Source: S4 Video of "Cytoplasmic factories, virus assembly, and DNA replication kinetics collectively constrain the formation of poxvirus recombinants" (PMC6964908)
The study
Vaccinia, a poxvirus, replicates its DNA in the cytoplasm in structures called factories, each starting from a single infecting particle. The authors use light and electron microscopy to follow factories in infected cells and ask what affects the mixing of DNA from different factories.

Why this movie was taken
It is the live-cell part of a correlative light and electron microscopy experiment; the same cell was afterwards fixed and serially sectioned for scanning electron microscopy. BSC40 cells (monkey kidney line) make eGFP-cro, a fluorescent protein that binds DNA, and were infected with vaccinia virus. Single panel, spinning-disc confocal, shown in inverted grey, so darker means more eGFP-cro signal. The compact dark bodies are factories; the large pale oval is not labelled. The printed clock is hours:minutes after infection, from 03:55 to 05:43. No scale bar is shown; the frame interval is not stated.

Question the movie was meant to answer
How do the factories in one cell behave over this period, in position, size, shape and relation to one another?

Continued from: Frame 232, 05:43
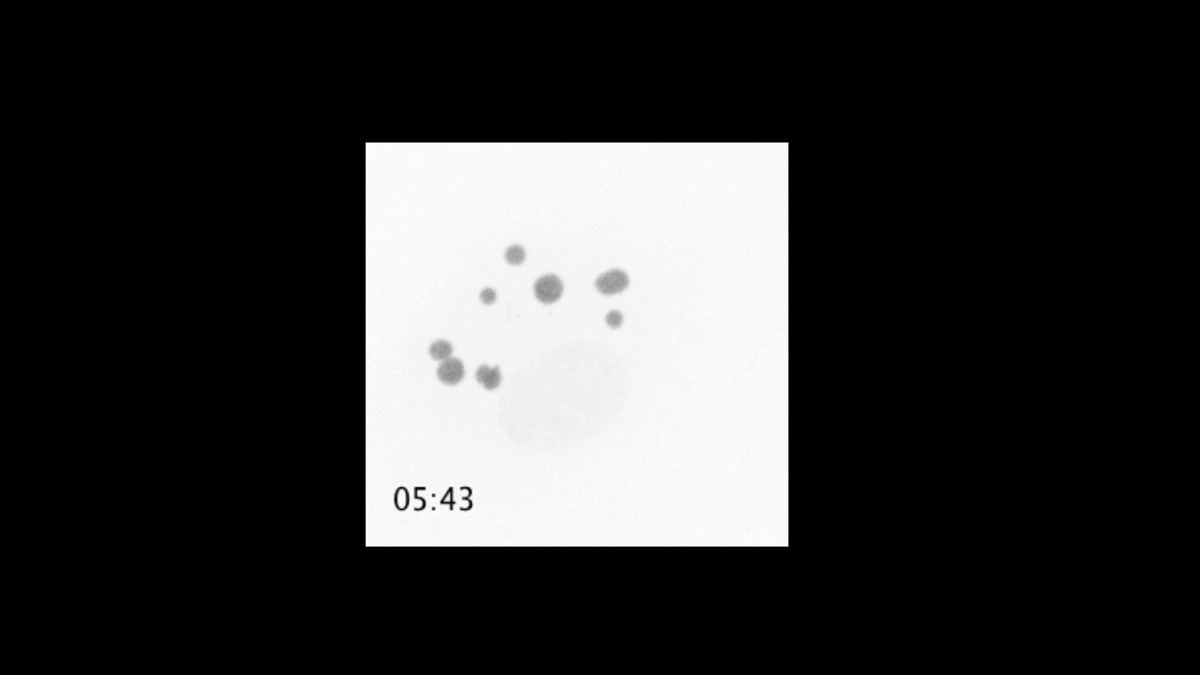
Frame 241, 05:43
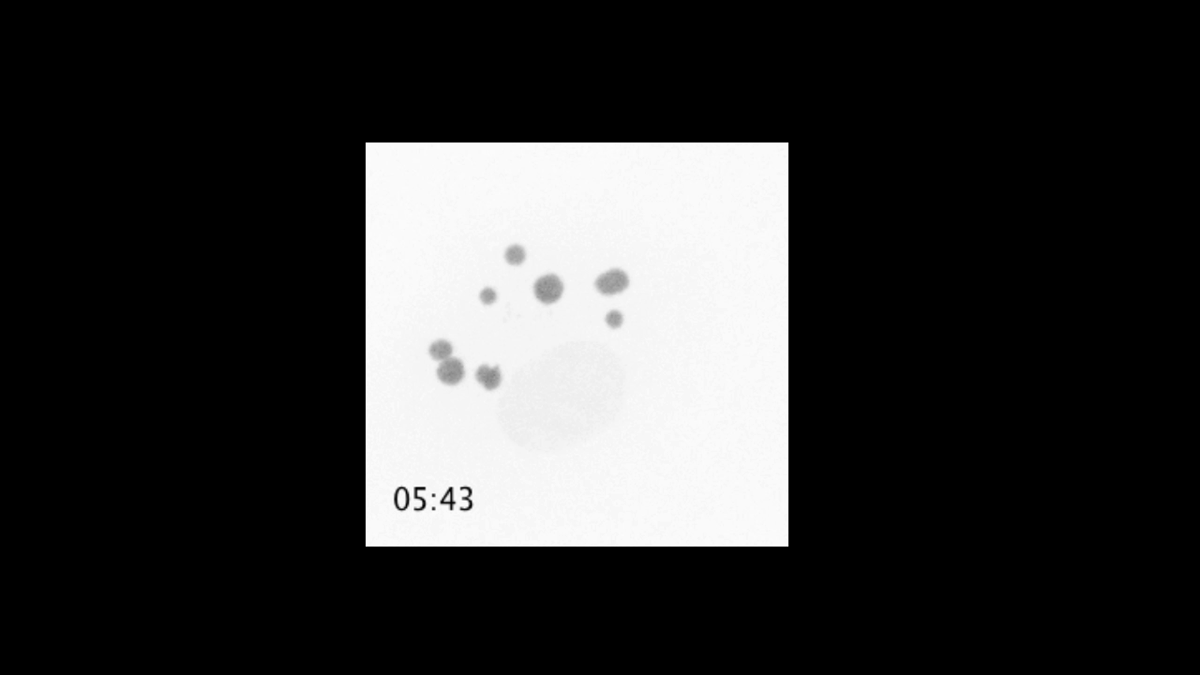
The factories show no new behaviour here: the clock still reads 05:43 and every body keeps its place and outline, so this is the same moment held, and it says nothing about whether any pair is stable.

As the endpoint, this cell has eight outlines. Counting the three closely joined pairs as two founders each still accounts for the original eleven, so no factory needs to have been lost. The outermost pair is smooth but remains oval, and the pair beside the nucleus is still lobed. The faintest pair and its large neighbour touch with a clear notch. Nearly two hours of movement therefore brought repeated contact but, at most, a few slow or partial mergers. That would probably delay mixing between genomes from different particles, although a DNA-binding reporter that marks all of them alike cannot show mixing directly.

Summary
Vaccinia copies its DNA in the cytoplasm, in factories that eGFP-cro marks by binding their DNA. At 03:55 this BSC40 cell holds eleven separate factories along one side of the nucleus, severalfold different in size. They stay mobile throughout: some pairs meet (from about 04:07), others approach and part, and bound pairs turn around each other, sometimes reversing. The outermost pair touches by 04:23, is clearly two-lobed at 04:27 and 04:47, and is a smooth but still oval body at 05:43. The faintest pair shortened from an elongated body to a nearly round one over an hour and a half, and touches its large neighbour at the end. The pair beside the nucleus repeatedly looked compact, at 04:35 and 04:55 with a sudden loss of signal as if one body had swung out of focus, yet is lobed at 05:43.

Growth is continuous. Isolated factories widen by roughly 50–70% while the nucleus keeps a similar size, which fits continuing replication. Signal per area falls by more than half, but the small isolated factories keep nearly all their total signal, whereas the nucleus loses almost half of its own. Spreading of the reporter over expanding viral DNA explains much of the fading. Some may also move from nucleus to factories, as described in these cells earlier (PMC4985154), though bleaching cannot be excluded. Stiff contents or ER between factories may slow merging, but neither is visible here.

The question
The movie answers partly. Position and size are clear: the factories change neighbours, stay on one side of the nucleus and enlarge. Isolated factories remain round, while joined ones are oval or lobed. Relations are less clear. Eleven outlines become eight, explained by three close pairings, and no founder need have vanished. Contact does not mean prompt fusion. The faintest pair is the best candidate, because its halves drew together as its outline rounded. The outermost pair is weaker: its lobe centres stayed almost equally far apart from 04:47 while both lobes swelled, which would fill in a notch without any merging. The perinuclear pair is lobed after more than an hour. One DNA marker in a single optical plane cannot prove merging or genome mixing.

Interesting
1. Large and small isolated factories widen by broadly similar proportions, so the initial size ranking persists. Growth may scale with DNA already present, and the early starters may keep their lead. I am confident in the enlargement, less so in the proportionality, because focus and early signal saturation affect width, especially in the largest bodies. Calibrated z-stacks with EdU pulses, with and without a replication inhibitor, would test it.

2. Small pieces of eGFP-cro signal come and go around factories. A faint fleck lay beside the faintest pair from about 04:11, was tied to it by a strand at 04:43 and was gone by 04:47. The perinuclear body carries a tail or point from 05:03 and three projections at 05:43, and several fainter flecks lie between the largest factory and the nucleus late on. They could be viral DNA pulled out by ER or motors, or small separate bodies. The shapes are clear but their cause is not. The matching serial sections, and live ER labelling with nocodazole, would help.

3. The nucleus and most factories shift the same way over the movie, while the largest factory's two small neighbours move farther from it. Shared cytoplasmic movement may add to local transport. I am fairly confident of the motions, though cell migration or stage drift could explain the shared part. Tracking against a cell-edge marker and fixed beads would separate these.

